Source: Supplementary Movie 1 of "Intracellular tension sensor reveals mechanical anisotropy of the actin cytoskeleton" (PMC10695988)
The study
The authors built a genetically encoded FRET tension sensor (TS) that binds and crosslinks actin filaments through the actin-binding domain of filamin-A. They express it in cultured human U2OS cells and compare its signal with the traction the cells exert on their substrate.

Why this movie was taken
It is the no-drug control for films of cells given drugs that alter myosin activity. One TS-expressing cell sits on a circular adhesive micropattern on a soft (2.8 kPa) polyacrylamide gel containing fluorescent beads. Left: map of FRET efficiency between EGFP (donor) and TagRFP (acceptor), colour scale 0.1 (red) to 0.3 (blue); by design, stretching the sensor lowers FRET. Right: traction stress calculated from bead displacements, with colour for magnitude (blue low, yellow high; bar up to 100, unit not printed) and black arrows for the traction vectors. Spinning-disk confocal, 60x. The clock runs from 00:00 to 01:00, apparently hours:minutes; 13 frames, so about 5 min apart. Scale bar 10 µm (left panel).

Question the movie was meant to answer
How do FRET efficiency and traction behave over time, and where in the cell, when no drug is added?

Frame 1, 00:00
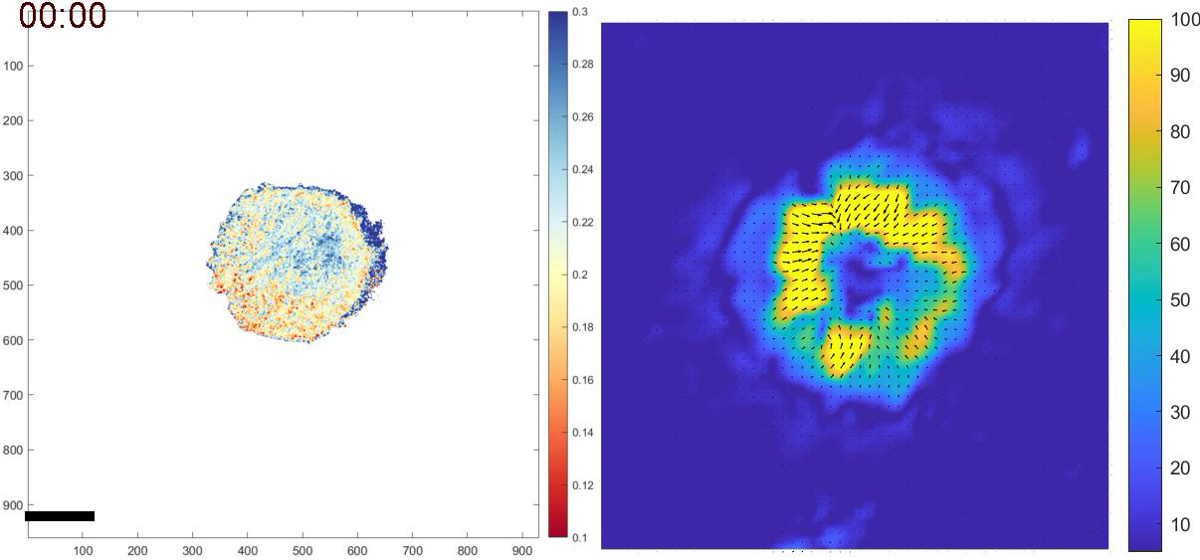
This U2OS cell holds itself in contractile balance with its substrate. Myosin II pulls on actin bundles and networks, focal adhesions pass that pull to the gel, and the disc-shaped pattern fixes how far the cell can spread. The sensor crosslinks filaments through filamin-A's actin-binding domain, so load on a crosslink should stretch it and lower FRET. Traction reports only the force reaching the gel, so internal tension and traction need not match point by point. Without drug, the hour should show how much both drift on their own.

The cell is already spread, about 25 µm across, and contracting: traction vectors point inward from a peripheral ring around a weakly loaded centre, as expected if peripheral adhesions carry the load. The ring is uneven, with a broad arc at or above the scale maximum and separate patches elsewhere. FRET averages near 0.2, lower along one margin, suggesting more stretched sensors, and higher in an off-centre interior patch, perhaps near the nucleus. If the panels share an orientation, the low-FRET margin meets a strong traction patch but not most of the strongest arc. The very high FRET rim on the opposite side may mark unloaded actin in a thin protrusion, or unreliable ratios where signal is dim.

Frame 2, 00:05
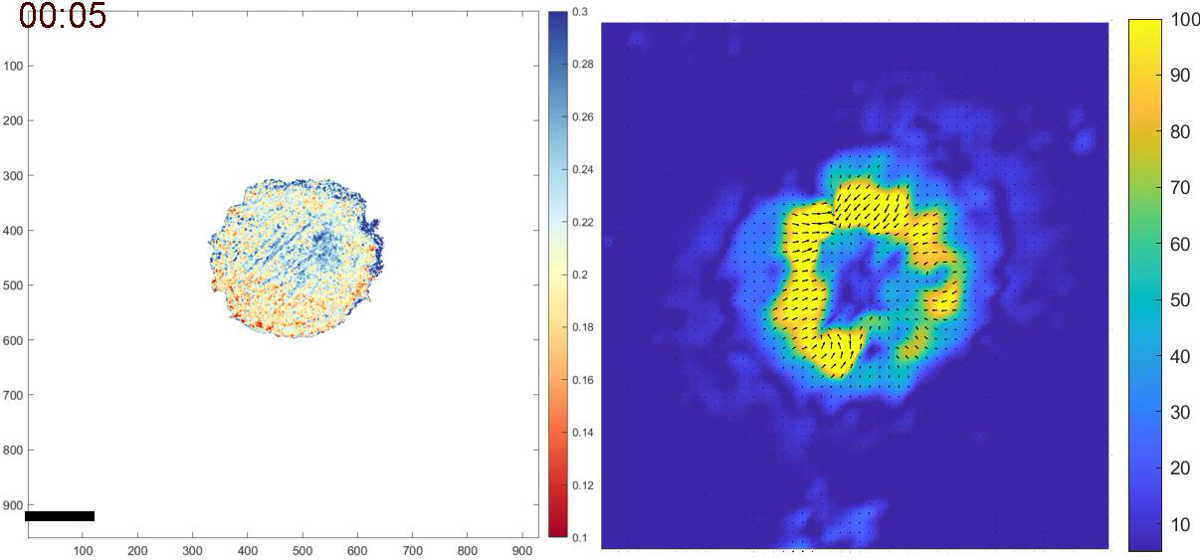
The cell keeps its overall contractile pattern but redistributes load among its peripheral adhesions. The separate traction patch by the low-FRET margin has joined the main arc, while on the opposite flank one patch weakens and another strengthens beside a new gap. Vectors still point inward, so this looks like local exchange of load, probably through adhesion turnover and shifting myosin pull, rather than a change in whole-cell contractility. Much of the ring is off the scale, so total force cannot be judged by eye.

FRET stays near 0.2, and the low-FRET margin persists without an obvious further drop where traction joined up. Parallel higher-FRET streaks now stand out in the interior, probably actin bundles, running roughly along the pull of the strongest arc. If so, crosslinks within a loaded bundle may be little stretched, although sensor density could also affect the ratio. The very high FRET rim has thinned and become patchier as the edge shifts, fitting either a changing protrusion or unreliable dim-edge ratios.

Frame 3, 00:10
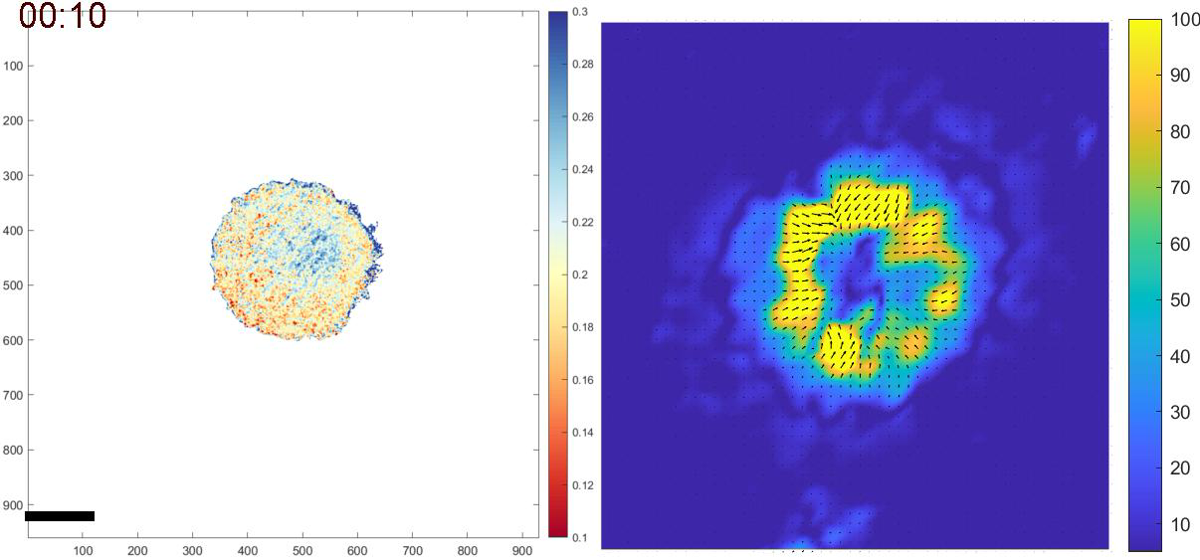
The cell keeps its inward-pulling ring while continuing to shuffle load among peripheral adhesions. The traction patch beside the low-FRET margin has separated from the main arc again, so its joining at 00:05 was a reversible fluctuation, not a lasting link. Next to it on the weaker flank, a smaller patch strengthens, and another part of the ring extends toward the cell centre. Gains and losses at neighbouring sites over five minutes fit adhesion or actomyosin remodelling, though sites this close are also hard for the traction calculation to separate.

Average FRET slips from about 0.214 to 0.206, and the drop spans the interior and much of the periphery, including the side under the strong arc. Taken at face value, crosslinks across the cell are a little more stretched, yet average traction barely changes. A focus change or acceptor bleaching could also lower the ratio, and the movie shows neither channel alone. The interior patch keeps its higher FRET, but the parallel streaks have largely faded, which weakens my earlier reading of them as stable, little-stretched bundles; they may have remodelled or left focus.

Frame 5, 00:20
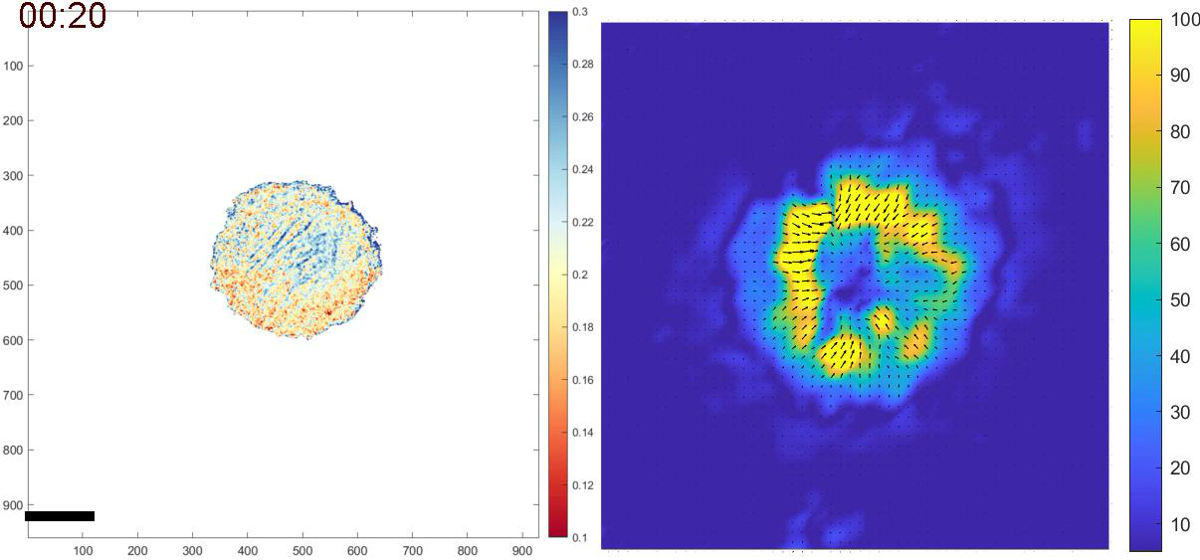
The cell keeps its inward pull but seems to align part of it along one internal axis. The parallel higher-FRET streaks return, sharpest at 00:15, and persist, so their fading at 00:10 was probably a focus change or brief remodelling, and a bundle reading regains support. If the panels share an orientation, the traction patch by the low-FRET margin now pulls along the streaks, opposite to the strong arc across the cell. That is what contractile bundles anchored at both ends would do, although the adhesions themselves are not visible.

Load also shifts locally. One flank patch joins the main arc at 00:15 and then weakens, and low-FRET pixels gather at the adjacent cell edge at 00:15 and partly disperse by 00:20. This is the direction expected if crosslinks there stretch with the pull, though low FRET also rises along the lower margin, where traction does not match it. A traction spot inside the ring grows strong, perhaps a more central adhesion taking load or a reconstruction effect.

The spread of low FRET under the strong arc was transient. The arc stays strong beside intermediate or higher FRET, so crosslink stretch and substrate traction do not match point by point.

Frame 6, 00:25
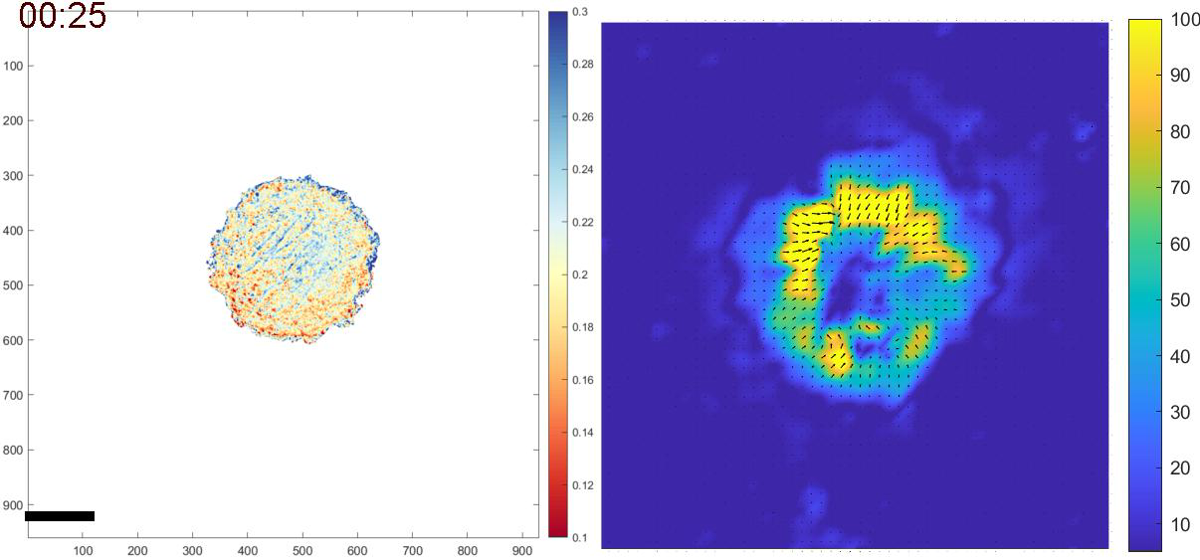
The cell eases its pull on the side with the low-FRET margin while keeping the strong arc opposite. The patch there shrinks, the adjoining arm of the arc retracts, and the weakly loaded centre widens. Forces on an isolated cell should nearly balance, so the strong arc has probably weakened too, hidden by its off-scale values, or milder traction elsewhere compensates.

FRET does not rise with this local unloading: the margin stays low, with perhaps a few more low pixels. Crosslinks there may be loaded by forces balanced within the actin network, which never reach the gel, or sensor stretch may lag behind traction.

The interior streaks persist but are finer and fainter, and vectors in the shrunken patch fan out instead of all following them, so the bundle-axis alignment is loosening. The inner traction spot has largely faded, making a stable central adhesion less likely than a brief contact or reconstruction effect.

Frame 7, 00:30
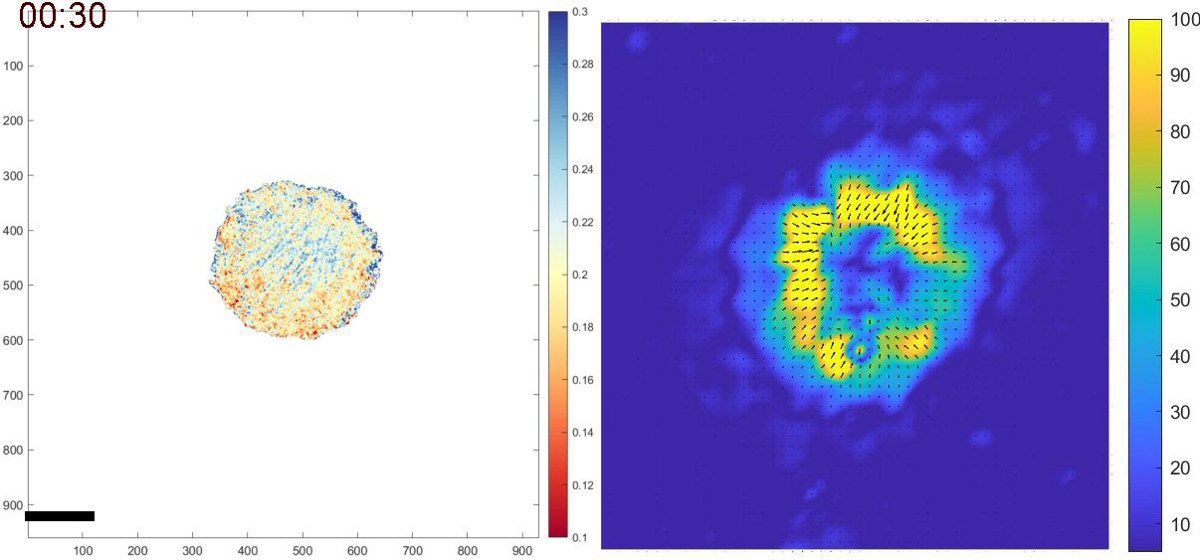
The cell regains part of the pull it had eased at 00:25, so that unloading was another reversible fluctuation. Traction beside the low-FRET margin strengthens, and the arm of the strong arc extends back almost to meet it. The patch across the lower flank also grows, while the far end of the arc weakens.

The loosening of the internal axis has reversed too. If the panels share an orientation, vectors in the patch by the low-FRET margin again run along the interior streaks, and those across the cell in the strong arc turn to oppose them. The streaks themselves keep their common direction but are fainter than at 00:20. Force can therefore realign while the bundles look weaker in the FRET map, so streak contrast is a poor gauge of how hard a bundle array pulls.

FRET along the margin does not fall as traction recovers; the lowest pixels may even be fewer. Average crosslink stretch therefore does not simply track local traction over five minutes. The inner spot fades further, and a tiny ringed spot appears nearby, more likely a bead-tracking error than a new adhesion.

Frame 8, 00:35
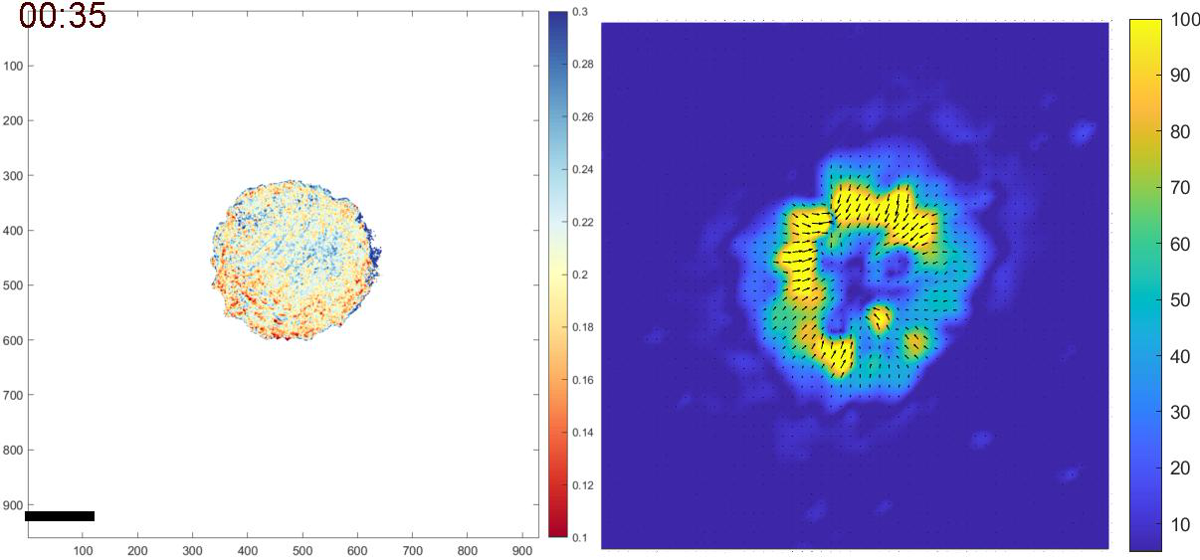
The cell keeps its main pulling axis but sheds load from the ends of its traction ring, and average traction reaches its lowest level so far. The patch across the lower flank shrinks and the far end of the strong arc pulls back. The patch by the low-FRET margin stays strong and now connects to the arc, although that link lies below the scale maximum. Its vectors still oppose those across the cell, although the interior streaks have blurred and left a broader off-centre patch of higher FRET. The force axis can therefore outlast visible streaks, which further loosens my link between the two unless the bundles have only left focus.

The ringed spot is gone, as a tracking error would be. A strong spot returns inside the ring, pulling inward. A short-lived inner adhesion is possible, but its on-off behaviour makes poor bead tracking at least as likely.

Low-FRET pixels look slightly denser along the lower margin, without a matching rise in traction there. Average FRET stays at about 0.205, so this fall in pull brings no measurable relaxation of the crosslinks.

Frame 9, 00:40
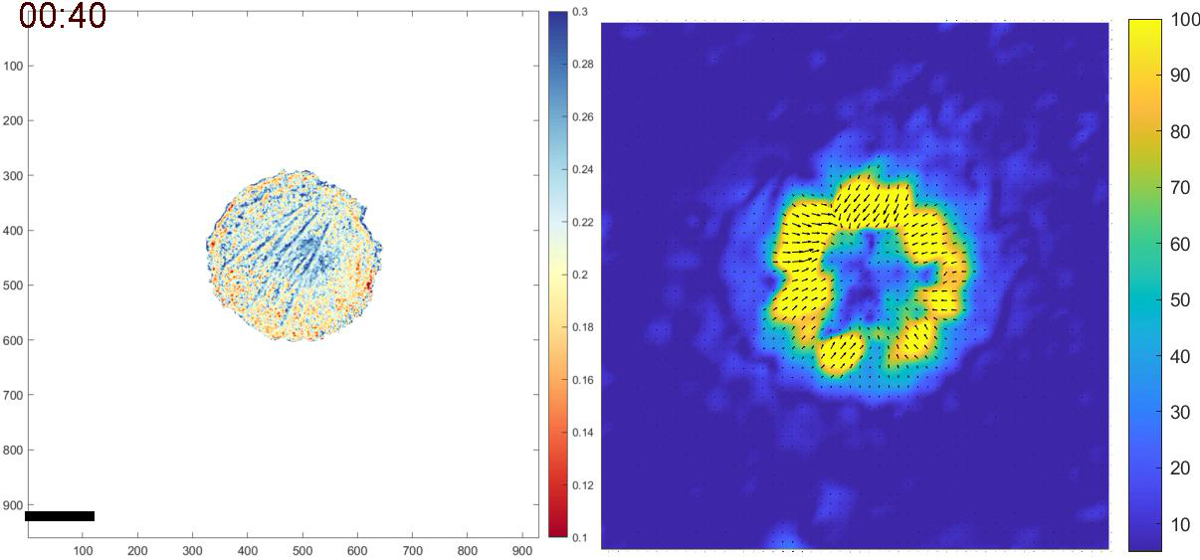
The cell now appears to pull harder around most of its perimeter, a broader change than the earlier local exchanges. The area at the top of the traction scale more than doubles, filling the formerly weak flank and widening the arc opposite. The cell also spreads by about 7% in area, mostly where its edge moves outward, by up to 1 µm, beside the strong arc. Inward pulls rising on facing sides would fit a whole-cell increase in myosin-driven contraction. The inner spot has vanished, favouring a tracking error over a lasting adhesion.

FRET moves the opposite way from a simple stretch response: its average rises from about 0.205 to 0.219, the largest step so far. The interior streaks return sharply, now fanning from nearly parallel to more steeply tilted across the cell, and the original low-FRET margin is much less distinct, so it is not as fixed as I had suggested. The very high FRET rim has mostly gone. Only the newly loaded flank stays comparatively low in FRET, with scattered low pixels, perhaps local crosslink stretch.

A focus shift toward basal bundles could sharpen the streaks, change the ratio and alter bead tracking; background traction also rises. The whole-cell increase remains provisional.

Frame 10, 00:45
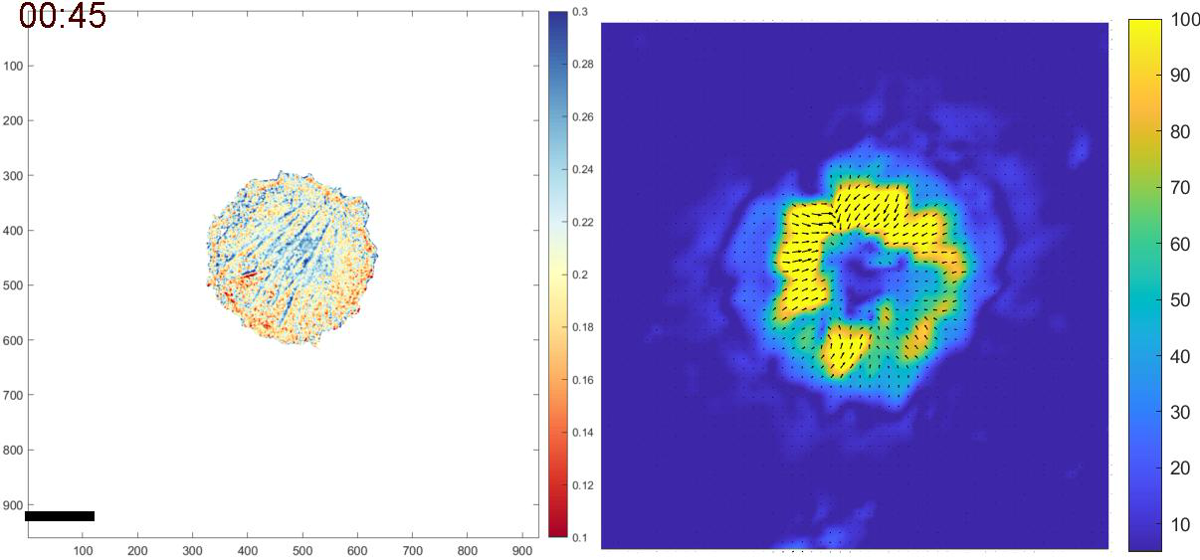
The cell's crosslinks shift back toward lower FRET, reversing much of the rise seen at 00:40: the average falls from about 0.219 to 0.210. The high-FRET interior dims slightly and low-FRET pixels return along the original lower margin and persist along the neighbouring flank. If the 00:40 rise was a real easing of crosslink stretch, it was brief; a focus or exposure difference at that one time would look the same.

Whether the pull on the gel also changed cannot be told. The traction map now repeats the 00:00 map exactly, down to the noise outside the cell, so it is not a measurement of this moment, and the 00:40 rise in traction can be neither confirmed nor ruled out as lasting.

The streaks stay sharp and high in FRET and keep the fan that appeared at 00:40, with one now reaching far toward the lower margin. Their persistence as average FRET falls suggests a bundle array that lasts at least five minutes. One low-FRET streak lies against a high-FRET streak, where filament movement between channel exposures could split one structure into a false pair.

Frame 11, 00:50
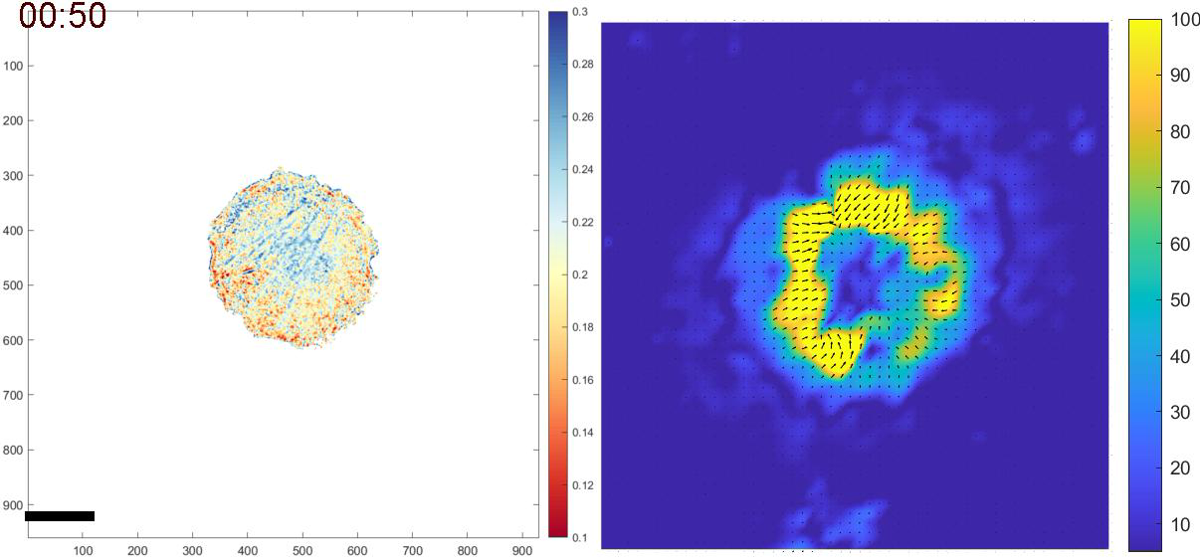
The cell's bundle array becomes less distinct. The long fanned streaks lose contrast and break into shorter segments around a persistent high-FRET patch, but they keep the same fan of directions. This looks more like bundles thinning or leaving focus than a reorganisation of the array, although sensor leaving the bundles would have the same effect.

Average FRET eases only from about 0.210 to 0.208. Low-FRET pixels along the lower side are redistributed and are not more numerous overall: they cluster more at the margin's far left shoulder and along its base, while the edge of the neighbouring flank recovers a little. Crosslink stretch, if that is what the ratio reports here, therefore shifts between neighbouring stretches of edge within five minutes without a change in the whole-cell level. The paired high- and low-FRET streak has faded but is still present.

These FRET shifts have no traction partner. The traction map is now an exact repeat of 00:05, so the apparent rejoining of the patch to the arc belongs to that earlier time.

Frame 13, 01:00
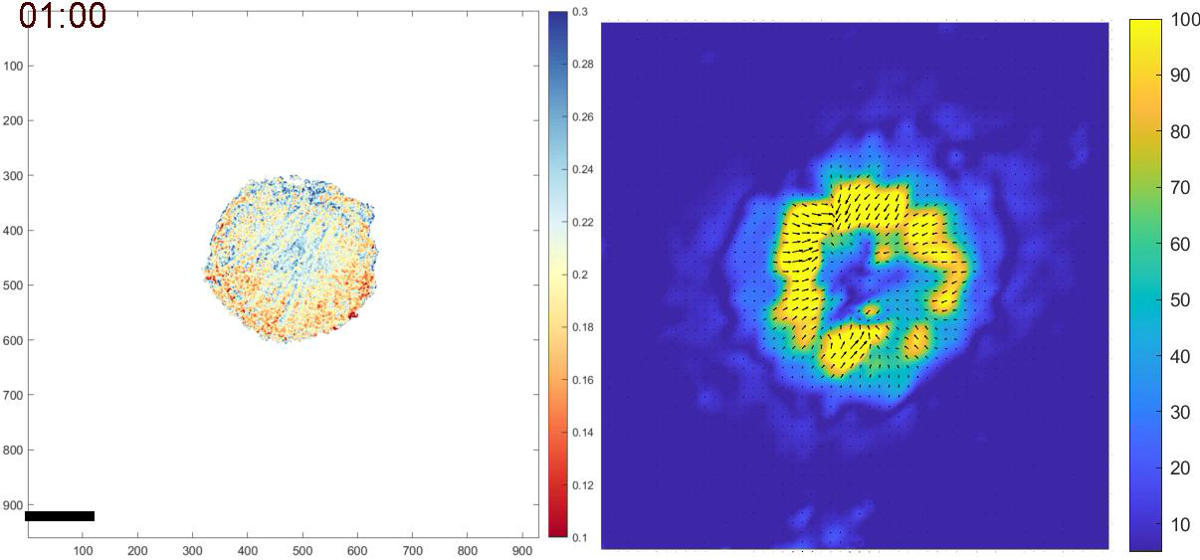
The cell ends the hour with its FRET pattern more lopsided but its average close to 0.205, much as it was through 00:15–00:35. FRET falls along the flank beside the original low-FRET margin, to about 0.18, and rises to about 0.22 on the side facing that margin. Low FRET now covers a continuous lower crescent instead of mainly one margin. Crosslinks on the flank may be more stretched than before. Loss of its high-FRET edge, a focus change or acceptor bleaching could contribute, and the lowest cluster lies at the extreme edge, where ratios are less reliable.

The interior streaks fade further while keeping a loose fan around the high-FRET patch. The bundle array probably remains but contributes less contrast, or lies further from focus.

The traction maps at 00:55 and 01:00 exactly repeat those at 00:10 and 00:15, so they cannot show whether the flank is also pulling harder. Without drug, then, the crosslink signal is redistributed over tens of minutes around a stable average, while the traction record, valid only to 00:40, shows a ring whose patches exchange load within minutes.

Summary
Myosin II probably supplies the pull that this U2OS cell sends through actin and peripheral adhesions to the gel. The sensor reports stretch at its own actin crosslinks, and traction reports force reaching the gel. From 00:00 to 00:40 the cell keeps an inward-pulling ring around a weakly loaded centre, while patches join, shrink and recover within 5–10 minutes. Average traction sags to its lowest at 00:35, then rises broadly at 00:40.

The traction maps from 00:45 to 01:00 are exact repeats of those from 00:00 to 00:15, although the FRET maps are new. They say nothing about pull in that period.

Average FRET starts near 0.215, settles at about 0.205 by 00:15, jumps to about 0.219 at 00:40 and returns to 0.205 by 00:55. High-FRET streaks come and go, and fan out from 00:40. The very high FRET rim fades, and low FRET spreads onto that flank.

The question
Partly. Without drug, average FRET wanders over about 0.015 with a small net fall. Low FRET favours the lower margin throughout, weakly at 00:40, and spreads along the neighbouring flank. Traction stays peripheral and inward, with local fluctuations, through 00:40. In the drug films, average FRET falls from about 0.19 to 0.16 with calyculin-A, some of it before the drug, and rises from about 0.21 to 0.23 across the blebbistatin gap. Those shifts exceed this cell's drift, but not by much.

FRET and traction do not simply oppose each other. Both rise at 00:40, and the strongest arc often lies beside intermediate or high FRET. The clearest match in the expected direction is brief: at 00:15 one flank's traction patch joins the arc as low FRET gathers at its edge.

Saturated values hide total force. The two panels have nearly the same scale, with ring and cell roughly concentric, but their registration is not stated. One cell cannot show typical variation.

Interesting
1. The interior forms parallel high-FRET streaks (sharpest at 00:15) that fan out at 00:40–00:45. They may be actin bundles whose crosslinks carry little stretch even if the bundles are loaded; in other U2OS cells, ventral stress fibres carry more tension than dorsal fibres or transverse arcs [PMC4352062]. Confidence is moderate that they are bundles, low on load. Image F-actin in z-stacks, cut single bundles by laser, and compare with a sensor that cannot bear force.

2. At 00:40 FRET rises while traction rises and the cell spreads by about 7%, opposite to a simple stretch response. Myosin may load bundles and adhesions while crosslinks elsewhere relax, or focus may have shifted. Confidence is low. Repeat with focus lock, separate donor and acceptor intensities, and a no-force control.

3. The ring is lopsided on a circular pattern, with one arc dominant through 00:40. Internal bundle polarity may set the force axis; fibroblasts on circular islands can break symmetry from radial to parallel bundles [PMC6432717]. Confidence is moderate for the asymmetry, low for its cause. Image paxillin and myosin II with traction in many cells, using an unsaturated scale.

